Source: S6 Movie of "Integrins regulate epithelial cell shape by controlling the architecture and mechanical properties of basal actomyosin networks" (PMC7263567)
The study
The authors make mosaic egg chambers in which some follicle cells lack the integrin βPS subunit (null allele of myospheroid, mys), and use live imaging, laser ablation and fixed staining to test what integrins do in basal actomyosin networks and cell shape.

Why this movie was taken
It follows living mutant cells in a cultured stage 10 (S10) mosaic egg chamber, focused on the basal surface of the epithelium. Resille-GFP (green) marks cell membranes. A separate GFP marks control cells; mys mutant cells lack it and look dark inside with green outlines. Sqh-mCherry reports myosin II regulatory light chain. Top panel: merge, with myosin in red; bottom panel: Sqh-mCherry alone in grey. The methods give z-stacks of 20–23 slices, 0.42 µm apart, every 30 s for up to 1 h; no clock or scale bar is visible in the supplied frames.

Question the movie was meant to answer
How do membrane outline, basal area and basal myosin behave over time in follicle cells lacking integrin, and are they related?

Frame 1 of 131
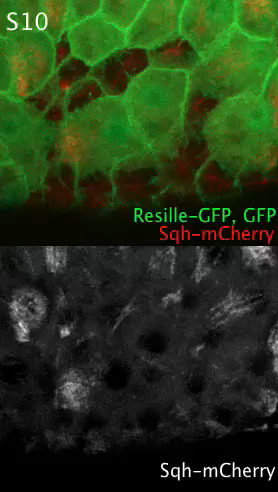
The follicular epithelium is a single cell layer enclosing the germline, its basal side resting on a basement membrane. From other work, integrins there link the matrix through talin to parallel actomyosin bundles. At stages 9–10 myosin II accumulates on these bundles in pulses lasting minutes, shrinking the basal surface, which then relaxes; this helps elongate the egg. Removing βPS should cut the main matrix link while leaving neighbours intact, so the mosaic tests whether myosin still assembles without it and whether basal area and outline follow.

At the start, control cells seem to be in different phases of myosin activity: some hold dense Sqh-mCherry meshworks, one has parallel, fibre-like bundles, and others carry little. Mutant cells, lacking cytoplasmic GFP, form a chain between controls and another group near the chamber's rim. Many expose small, angular basal profiles, squeezed between broad control cells, yet they still assemble myosin: one contains a compact bright clump, others short streaks. Their small areas could reflect their own contraction, weak spreading without adhesion, or compression by neighbours; one frame cannot decide. The round myosin-free holes are probably nuclei, where the curved tissue is sectioned above its basal surface, so faint myosin there need not mean a relaxed cortex.

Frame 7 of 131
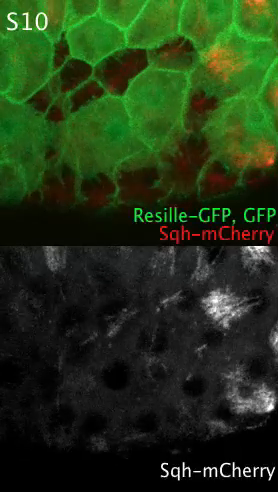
Basal myosin is cycling cell by cell rather than rising or falling across the sheet. Over about 3 minutes, if frames are 30 s apart, two control cells lose their Sqh-mCherry meshworks. Meanwhile, the control cell with parallel bundles fills in between them to form a dense network, and another near the rim recruits myosin first at one edge, then inward. Opposite changes at once rule out bleaching as the main cause and fit locally timed activation, probably through Rho–Rho kinase.

Mutant cells also remodel myosin. The compact clump fades over the first few frames, and its cell's basal profile looks somewhat broader and rounder by the end, suggesting relaxation, though a small focus shift on this curved tissue could contribute. Two neighbouring mutants keep oblique streaks, one reshaping from a clump into a thinner strand. Myosin assembly and loss therefore do not require βPS, but whether these weaker structures drive mutant area changes remains open.

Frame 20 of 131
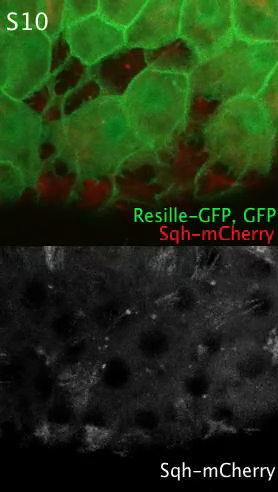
Two control cells finish their contractile pulses over about 6.5 minutes, if frames are 30 s apart. The upper one loses about half of its added Sqh-mCherry within a minute and most of it within two to three, but its parallel fibres stay visible. Myosin is probably unloading from actin bundles that persist, as expected if Rho-kinase activity falls and phosphatase wins. In the cell near the rim, the myosin domain spreads away from the rim, then fades over roughly 2–3 minutes, so activation travels within a cell. The broad control beside the mutant chain, which lost its meshwork at the start, begins a second one in the same part of the cell, direct evidence that one cell reloads.

Mutant cells also diverge: the streak in the largest chain cell breaks down into bright puncta, while its neighbour's streak persists but weakens. Several rim mutants gain diffuse, patchy myosin, without clear parallel bundles. Most chain cells change little in area, so these weak structures do not visibly constrict them here. Rounder small profiles near the rim, and clearer nuclei elsewhere, may partly reflect a focus shift.

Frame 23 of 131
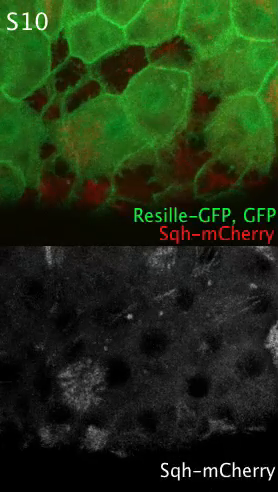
The broad control cell beside the mutant chain moves from starting a pulse to a full one in about 1.5 minutes, if frames are 30 s apart. Its sparse Sqh-mCherry patch gains density and spreads frame by frame into a rounded meshwork of short filaments and puncta on one side of the nucleus. Such speed fits recruitment of existing myosin onto basal actin, probably through a local burst of Rho-kinase activity. The cell's outline has not yet clearly shrunk, so contraction may lag behind recruitment or be resisted by matrix adhesion.

The mutants do not join this pulse. In the chain cell farthest along, a broad, frayed myosin band narrows into a thin strand, suggesting bundling or loss of side filaments, while the largest chain cell keeps its punctum. A small mutant wedged between controls loses much of its clump. Chain-cell areas barely change, so neither their own myosin nor the neighbour's pulse has yet visibly reshaped them.

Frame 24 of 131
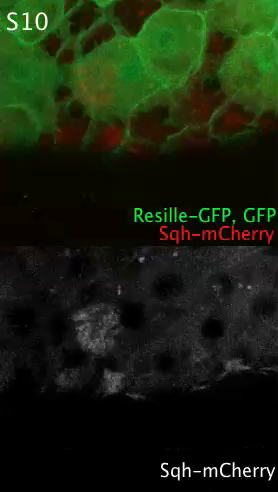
The whole egg chamber has shifted within one 30 s interval by about the width of a control cell; the cells have not rearranged. Control cells, mutants and nuclei move together and keep their neighbours, as expected if the sample or stage moved. Follicle cells crawling or contracting would instead distort the mosaic. Another movie from the same study jumps at the same frame number, so movement of the preparation is likelier than a twitch of this chamber's own muscle sheath, although the two fields could belong to one chamber. From other work, egg chamber rotation has ended by stage 10, so it is an unlikely cause.

Within that shift, the control cell beside the mutant chain sustains its pulse. Its Sqh-mCherry meshwork stays on the same side of the nucleus, at similar size and perhaps slightly denser, while the cell's outline shows no clear contraction. The rim mutants keep their separate myosin patches, and the largest chain cell keeps its punctum, although this cell is now partly out of view. The mutant with the thin strand has left the field, so its later behaviour cannot be judged here. Small changes in rim myosin may reflect a new optical plane through curved tissue.

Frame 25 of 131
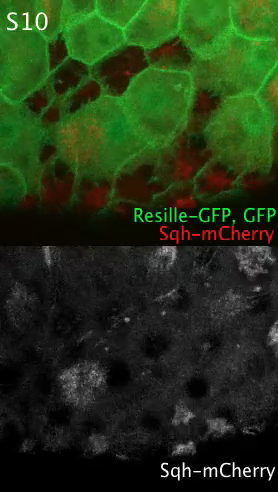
The egg chamber has been carried back almost as a rigid body within one 30 s interval, to within a small fraction of a cell of its earlier position, so control cells, mutants and nuclei keep their arrangement. So exact a return argues against steady drift and fits a brief displacement of the preparation or stage; a muscle-sheath twitch is less likely but not excluded. The chain mutants are back in view, still small and angular; the farthest one keeps its thin oblique myosin strand and the largest its punctum, so both structures outlast the disturbance.

The control cell beside the chain keeps its Sqh-mCherry meshwork at about the same size, with no clear change in outline. Rim mutants differ: patches become more compact and conspicuous in some, while those below the pulsing control cell dim. Myosin is probably being recruited and lost cell by cell, but a slight tilt of this curved edge could produce the same split. Other control cells with dense meshworks have come into view, so their pulses cannot be dated to this interval.

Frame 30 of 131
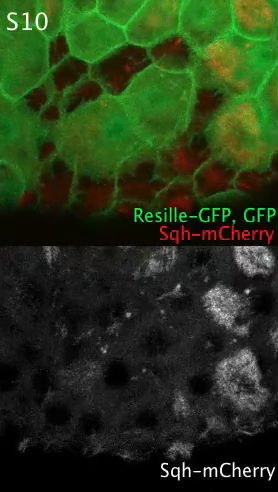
The same two control cells near the rim side of the mosaic that pulsed early in the movie load myosin again, as the control beside the mutant chain ends its own pulse. In the upper cell, faint Sqh-mCherry thickens first; about 30 s later the lower cell loads myosin along short parallel fibres, probably existing basal actin bundles. Both build dense meshworks over about 2 minutes, if frames are 30 s apart, and then hold a plateau. One time point, frame 27, already shows the later state and seems to be shown out of order, which makes the rise look abrupt. Over the same minutes the older meshwork declines steadily and is nearly gone by the end, about 6–7 minutes after it began to load. Changes in opposite directions argue against a brightness shift. Near-simultaneous onset hints at coupling between neighbours, but in their first pulses the same two cells peaked about 2.5 minutes apart, so this may be chance.

The farthest chain mutant gathers its strand into a bright head with a tapering tail, suggesting local clustering without a broad meshwork. Rim mutants weaken or lose most of their patches. Chain-cell areas barely change, and the new control pulses have not yet clearly shrunk their cells.

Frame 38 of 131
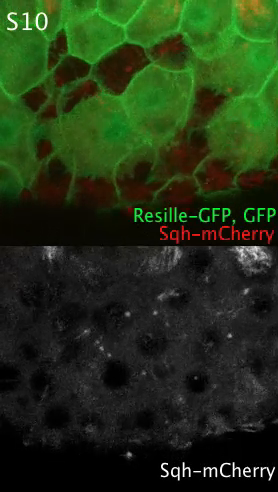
The two control cells that pulsed almost together now switch off separately, so each probably times its own myosin release even if their onset was coupled. The upper one drops its Sqh-mCherry meshwork first, over about 1–1.5 minutes at 30 s per frame, leaving faint thin fibres. In the lower one the gap over the nucleus fills and the myosin domain compacts toward the rim. It then fades sharply, roughly 1.5–2 minutes after its neighbour. Compaction before loss suggests the network contracts internally before myosin unloads, although one-sided disassembly could look similar. Two controls farther from the rim keep dense or fibrous myosin, which argues against bleaching or a sheet-wide focus change.

In the farthest chain mutant, the strand frays, weakens and regathers into a short streak, with its brightest part now at the opposite end. Other chain mutants keep isolated puncta, and the rim patches fade. The mutant beside the two controls looks slightly broader, perhaps by relaxation or a new optical plane; chain-cell areas otherwise show no clear myosin-linked change.

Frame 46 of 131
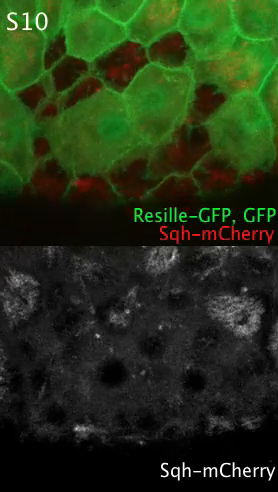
The upper of the two controls that recently switched off together pulses for the third time, so the same cell cycles repeatedly, here about 9–10 minutes after its last peak. Its thin residual fibres regain Sqh-mCherry first, then fill into a dense meshwork within about 1.5–2 minutes at 30 s per frame, consistent with reloading of persistent basal actin; its former partner stays quiet, so any coupling is not obligatory. A control across the mosaic began about two minutes earlier, while a control farther from the rim fills in between its parallel fibres and starts to dim, and another loses its meshwork.

The largest chain mutant now mounts its clearest myosin response so far. A compact patch forms, grows and becomes an irregular, clumpy band over about 2.5 minutes. Mutants can therefore assemble more than isolated puncta, but without a broad meshwork. The isolated mutant between the controls, which holds little myosin, keeps broadening, its exposed profile growing by roughly a fifth. This is consistent with slow relaxation or retreat of covering neighbours. The farthest chain mutant's streak fades, while several rim mutants gain patches late.

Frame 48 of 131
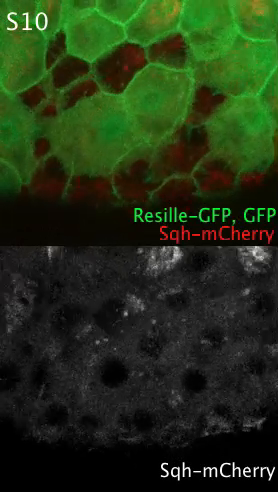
The controls on opposite sides of the mosaic are still loading myosin when the sequence jumps. In the first step both keep dense Sqh-mCherry meshworks, and the largest chain mutant keeps its clumpy band. The next frame then shows both controls with little myosin, the mutant with only a compact patch and a separate punctum, and other cells changed at once.

That whole state, in controls and mutants alike, closely matches the tissue about three minutes earlier, before the pulse of the repeat-pulsing control had begun. A sheet of independently timed cells would not return together to the same earlier pattern, so this is probably a time point shown out of order, not a release of myosin. The apparent broadening of the largest chain mutant and the fading of a rim mutant's patch belong to that earlier state too, so neither can be used to link myosin to area. What can be read here is only that, just before the jump, control meshworks and the mutant's band were both sustained.

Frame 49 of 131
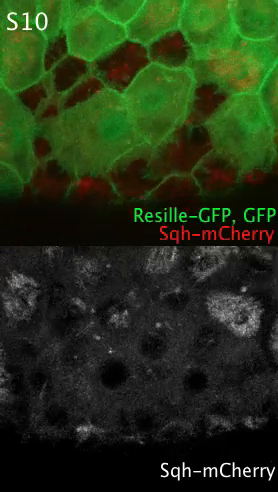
The two controls on opposite sides of the mosaic carry broad, dense Sqh-mCherry meshworks, as they did before the out-of-place frame. Set against that earlier state, the control beside the mutants has not reloaded from empty: it has gone on loading, slightly denser than before and surrounding a darker centre, probably the nucleus. Its build-up therefore takes about 2.5 minutes or more, like its earlier pulses, if frames are 30 s apart, and the across-mosaic control is on a plateau.

The largest chain mutant also continues its own sequence. Its clumpy band has drawn into an irregular patch in one part of the cell, so myosin is lost from some places and retained in others. A rim mutant still carries the bright clump it had before. The chain mutant's outline is slightly ragged, but any narrowing is too small to judge from one step, and neither control shows a clear constriction.

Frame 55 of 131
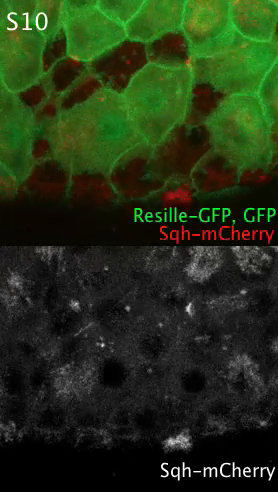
A control cell beside the mutants shuts down its pulse in stages. Its Sqh-mCherry meshwork holds at first, then clears from the side around the nucleus, leaving parallel fibres that fade over about 1.5–2 minutes at 30 s per frame. Myosin probably unloads regionally while the actin bundles persist. As it fades, the control below it begins loading myosin around its nucleus, and the broad control beside the chain gains a diffuse patch, its third pulse so far.

A mutant at the extreme rim makes the strongest mutant response yet: faint myosin becomes a dense clump in about one frame and persists. The membrane arch above it narrows meanwhile, suggesting constriction, although the curved edge could distort this. Conversely, the largest chain mutant's patch breaks into puncta as its outline becomes smoother and slightly broader. This ordered sequence strengthens the hint that mutant area follows myosin. Bright foci also form at corners where chain mutants meet controls, perhaps junctional myosin, but which cell owns them is unclear.

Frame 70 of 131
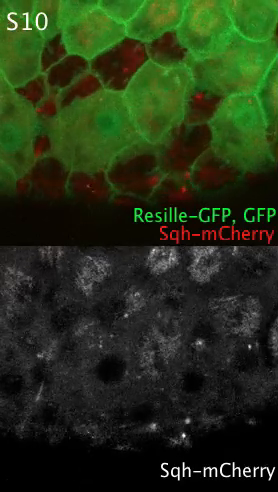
Myosin activity passes from cell to cell among the rim mutants, while the control beside them completes a full pulse. In that control, Sqh-mCherry closes around the nucleus into a broad meshwork over about 2.5 minutes, if frames are 30 s apart. It then clears from the nuclear side, leaving a crescent that fades over about 2 minutes, so unloading is again regional. The broad control beside the chain loses its diffuse patch. By the end, the control with parallel fibres fills in and another beside the chain gains patchy myosin.

The extreme-rim mutant's clump fades as at least two neighbouring mutants build irregular clumps, which last a few minutes before dispersing. In the isolated mutant, a loose patch tightens into a bright focus while the exposed basal profile shrinks by about a third, then begins to recover as the focus fades. Perhaps, without integrin anchorage, networks collapse inward and pull the cell edge with them. The extreme-rim profile seems broader after its clump fades, and chain outlines smooth as their foci weaken, again suggesting that area follows myosin, though focus on the curved rim limits this.

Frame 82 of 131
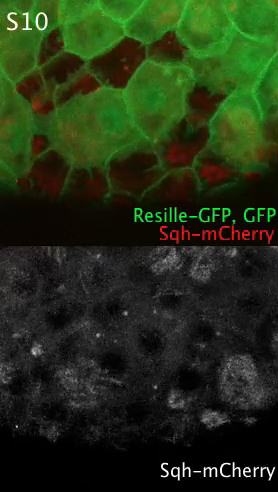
Two neighbouring control cells finish contractile pulses as a third, nearer the rim, starts one. The control with parallel fibres and the one beside the chain reach dense Sqh-mCherry meshworks within about 2 minutes, if frames are 30 s apart. Both myosin domains then compact before fading over 1–2 minutes, strengthening the idea that networks contract internally before unloading. The rim-side control then spreads a meshwork across its basal surface over about 3 minutes. For the control with parallel fibres this is the fourth pulse, peaking about 12 minutes after the third; the rim-side control reloads roughly 11 minutes after its last peak, so cells keep similar but unsynchronised cycles.

Two rim mutants build broad patches as that rim-side control loads; one patch shrinks into a compact clump, supporting inward collapse without anchorage. A round bright focus where mutant outlines meet lasts about 5 minutes, then disappears; it could be junctional myosin, or an aggregate of the tagged protein. A chain mutant gains a clump late. The isolated mutant, now nearly without myosin, regains the profile it lost, broadening by about 40%, as expected if it relaxes after contraction. Rim outlines become more angular, but nuclei elsewhere grow clearer, so focus still limits the reading there.

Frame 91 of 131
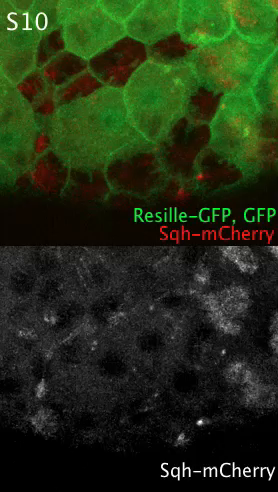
The rim mutants give the clearest link yet between myosin and basal area. Over about 4.5 minutes, if frames are 30 s apart, two of them lose their Sqh-mCherry clumps and broaden, the largest by about a quarter and its neighbour by about an eighth. Between them and the edge, another assembles a wide clump within about a minute, then condenses it while its arched profile shrinks. Focus drift alone would be unlikely to shift neighbours oppositely, so local contraction and relaxation are probable, although expanding cells may also push or pull their neighbours. Myosin can therefore apparently deform cells without βPS. The link is not uniform: the largest chain mutant gains a patch with little area change, and the isolated mutant narrows by about a fifth with only a weak myosin rise.

Control cells keep pulsing independently. The broad one beside the chain fills, then empties, while the rim-side one clears unevenly. Above it, the control with parallel fibres builds another meshwork around its nucleus in about 2–2.5 minutes, without obvious shrinkage. A control at the chain's end draws its meshwork into a bright focus at its edge, so inward collapse is not unique to mutants.

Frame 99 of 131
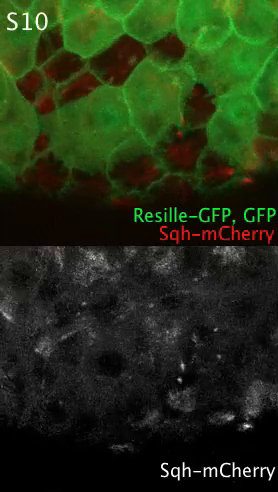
Rim mutants swap roles again, which strengthens the link between their myosin and basal area. The mutant that had condensed its clump loses it within about a minute, if frames are 30 s apart, and its arched profile looks wider. Next to it, the largest rim mutant forms a bright Sqh-mCherry focus at its tip, then adds a rounded patch about two minutes later as the tip pulls back, and its profile shrinks by about a sixth. The adjacent mutant's focus extends into a broad clump while its profile narrows by about a fifth. In contrast, the isolated mutant holds almost no myosin and broadens by about a third. The focus may be junctional myosin that precedes medial recruitment, although the nuclear hole fills too, so the optical plane may have moved basally.

Among controls, the one that had built a meshwork around its nucleus empties over about 1.5–2 minutes, leaving thin fibres along one edge. Its rim-side neighbour clears from the nuclear side and keeps a compact patch. The control bordering the isolated mutant begins loading puncta. Largest-chain-mutant myosin weakens and its outline smooths, again consistent with relaxation.

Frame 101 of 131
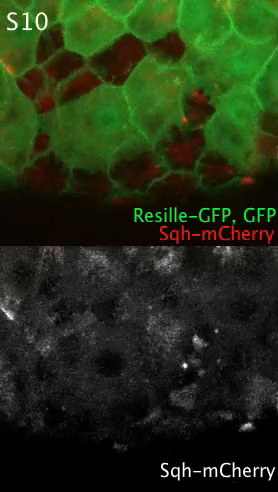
The isolated mutant between the controls assembles a compact Sqh-mCherry clump at its end nearer the chain, within about a minute if frames are 30 s apart. The tip beside this clump becomes blunter and the exposed profile is already about a fifth smaller, consistent with local contraction. At its opposite end, where it meets the largest rim mutant, two junctional foci give way to one brighter spot, perhaps by merging. The largest rim mutant keeps its rounded patch, while the mutant next to it toward the edge loses much of its clump without clear broadening.

The control bordering the isolated mutant spreads its scattered puncta into a diffuse patch, so loading continues, and the rim-side control's compact patch weakens further.

That rim-side control shows a full ring-like meshwork for a single step, while chain mutants briefly carry different foci. Cells across the mosaic then largely return to their prior states, so a misplaced time point is likelier than a 30 s pulse.

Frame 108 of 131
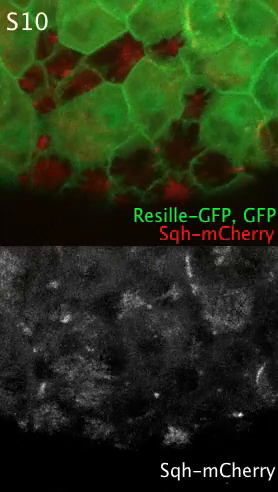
Myosin activity moves to a new set of cells, and mutants again change shape as their myosin changes. Over about 3.5 minutes, if frames are 30 s apart, the isolated mutant gives the clearest contraction of a single cell. As its clump peaks, its exposed profile keeps shrinking, reaching less than half its area of a few minutes before about a minute after the peak; it starts to widen as the clump fades. Such a delay is expected if myosin tension pulls the edge inward and release follows unloading; in wild-type follicle cells, basal area reduction also follows myosin by about a minute [PMC5865161]. The largest chain mutant builds a frayed Sqh-mCherry patch at one end. The farthest chain mutant gains a clump with a tapering strand, and its profile shrinks by about a quarter and becomes more jagged. Conversely, the largest rim mutant loses its rounded patch within about 1–2 minutes, and its dark profile then lengthens toward the isolated mutant, suggesting relaxation. Several other rim mutants load late, including the one in the edge arch.

The broad control beside the chain starts a pulse along parallel fibres on one side of its nucleus, probably by recruiting myosin onto existing basal actin, while the control bordering the isolated mutant slowly empties. Another control builds a meshwork over about two minutes, but neither has clearly shrunk. Mutants therefore seem to deform more readily, perhaps because matrix anchorage resists contraction in controls.

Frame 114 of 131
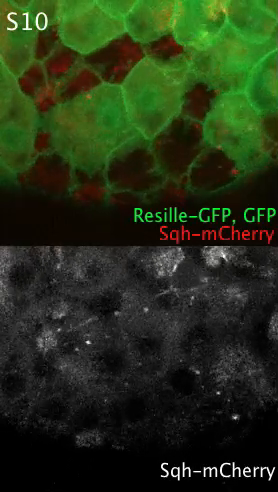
Myosin is released from one set of cells and loaded in another, and mutant outlines relax where it leaves. Over about 3 minutes, if frames are 30 s apart, the isolated mutant widens by more than half, completing the recovery that began as its clump faded. The largest rim mutant, also nearly free of myosin, widens by about a third and its neighbour by about a fifth. The farthest chain mutant's clump thins to a faint strand while its jagged profile fills out. The edge-arch mutant and several rim neighbours lose their patches. Conversely, a small mutant at the chain's opposite end builds a compact Sqh-mCherry clump as its profile appears more puckered.

In the broad control beside the chain, the meshwork holds, draws into a smaller patch, then fades to a diffuse remnant over the last minute or so. Another control farther from the rim also shrinks its meshwork to a remnant, again suggesting internal contraction before unloading. Meanwhile one control near it and the rim-side control load diffuse meshworks, which argues against bleaching. Neither clearly constricts, although a slight focus change may soften outlines, and simultaneous widening of neighbouring mutants could include some shared change of plane.

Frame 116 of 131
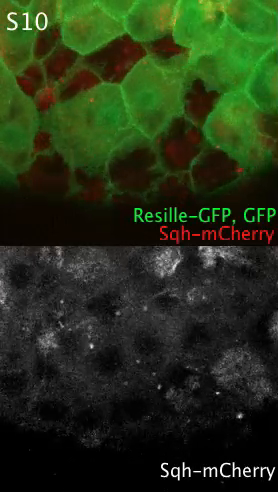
The rim-side control cell strengthens its pulse while myosin returns to the largest rim mutant. In the control, the diffuse Sqh-mCherry patch thickens into a broad, well-bounded meshwork with no obvious constriction. The largest rim mutant, quiet since losing its rounded patch, gains two separate clumps near its nucleus, and its profile starts to narrow again. So this mutant too can reload repeatedly without βPS, in isolated clumps rather than a continuous network. The small mutant at the chain's near end keeps its compact clump, and an extreme-rim patch weakens. The isolated mutant, with no conspicuous clump, is still widening and becomes more lobed, as expected late in its relaxation, though control edges pushing over it or a slight focus change may shape the lobes.

For a single step in between, the broad control beside the chain regains its meshwork and several rim mutants reload, then all revert. That state repeats the one about four minutes earlier, so it is a misplaced time point rather than a 30 s pulse; setting it aside, the new loading falls within about a minute.

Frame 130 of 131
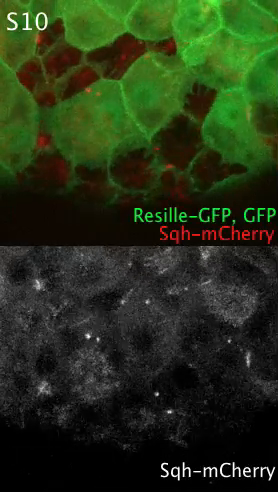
Myosin activity keeps moving between cells, and mutant outlines again change with it, over about 7 minutes if frames are 30 s apart. The farthest chain mutant condenses a bright Sqh-mCherry clump as its tapering tip pulls back and its exposed profile shrinks by about two-thirds, the largest change this cell shows. The clump then fades, but the tip stays blunt, so recovery lags. The largest rim mutant's clumps strengthen, then disperse, and its profile first narrows and then widens again. The isolated mutant does the same: a patch tightens to a focus, its profile falls by nearly a third, and it partly recovers as the focus fades. By the end both dark profiles are broad and nearly continuous, although focus may hide the membrane between them. Several mutant borders are scalloped, with control cytoplasm reaching into the dark profiles as short fingers. In another movie of this study, control cells appear to spread over mutant basal surfaces, so some of the area change could be neighbours advancing and retreating, not only the mutant's own contraction.

The rim-side control's meshwork retreats to one side before disappearing. As it finishes, the control above it loads a broad meshwork within about 2 minutes, and the broad control beside the chain starts another diffuse pulse. None clearly constricts, fitting the idea that anchorage resists deformation, while βPS is dispensable for repeated myosin assembly.

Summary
Follicle cells recruit myosin onto basal actin in repeated local pulses, which can contract the basal surface and then let it relax. The movie covers about 64 minutes, if frames are 30 s apart (130 images; the last frame is blank). Control cells cycled largely independently. The control with parallel fibres peaked near frames 6, 31, 50, 74, 91 and 110 and was loading again at the end, a cycle of about 9–12 minutes; the broad control beside the chain and the rim-side control repeated every 10–17 minutes. Sqh-mCherry meshworks typically loaded over 2–5 minutes and cleared over about 1–3 minutes. Some compacted before fading, and parallel fibres sometimes remained, suggesting that myosin unloads from persistent actin. Later control peaks were weaker, which slow bleaching may explain.

Mutants also assembled and lost myosin repeatedly, mostly as streaks, puncta or clumps, with occasional broader patches. Several narrowed as myosin condensed and broadened afterward, often by a fifth to two-thirds of the exposed profile. By frame 130 several had broad, scalloped profiles with little myosin. Two controls with traceable outlines varied by only about 7% and showed no clear pulse-linked constriction, perhaps because matrix adhesion resists deformation. A few time points are shown out of order: frames 48 and 115 repeat the states of frames 42 and 107, frame 100 resembles frames near 120, and frames 27 and 46 are displaced by a step or two, so the abrupt reversals there are not biology.

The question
The movie supports a link between myosin and basal area in integrin mutants. The best single cell is the isolated mutant. Its profile roughly doubled over the first 30 minutes as its early myosin faded, then shrank and recovered with each clump (minima near frames 68, 105 and 123). Its area followed its myosin inversely with a delay of about a minute (correlation about −0.7), and the farthest chain mutant behaved similarly, losing two-thirds of its profile around frames 120–126. Neighbouring rim mutants changed oppositely over frames 82–91, and image sharpness did not follow the isolated mutant's area, so focus alone is an unlikely cause. In wild-type follicle cells, basal area reduction also follows myosin by about a minute [PMC5865161].

The relation is not strict: the largest chain mutant gains a patch with little area change, and the isolated mutant narrows over frames 82–91 with only weak myosin. Dark area is also an imperfect measure, because control cells may spread over mutants, and several rim mutants change together late in the movie. Correlation alone cannot show that myosin causes the change. βPS is not needed for repeated myosin assembly here, although integrin or talin knockdown elsewhere strongly reduced basal myosin intensity and its oscillation [PMC5399299].

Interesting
1. Mutant borders with controls become scalloped, strikingly in frame 130. Control cells are probably pushing edges over weakly attached mutant surfaces: in another movie of the study, controls appear to spread over mutants, whereas controls do not spread over integrin-positive clones. Residual attachments or uneven retraction could add to it. I am confident of the shape, moderately of the cause. Labelling membranes of each genotype separately, with actin, and cutting single scallops would test this.

2. Compact Sqh foci form where cell outlines meet (frames 55 and 99), and one lasts about 5 minutes (frames 70–80). They may be junctional tension sites, but round dots can also be aggregates of tagged Sqh, as the study reports in another movie. Confidence is moderate for persistence and low for identity. Imaging E-cadherin and a tricellular-junction marker with myosin, then ablating foci, would help.

3. Some control networks clear first beside the nucleus (frames 49–55 and 60–67). In wild-type cells, myosin phosphatase moves to the medial pool about a minute after myosin [PMC5865161], so local phosphatase could drive this, or the nucleus may limit basal myosin. Confidence is moderate because uneven focus could mimic it. Thin-section volumetric imaging of myosin, basal actin and phosphatase would distinguish unloading from focus changes; perturbing phosphatase would test the mechanism.

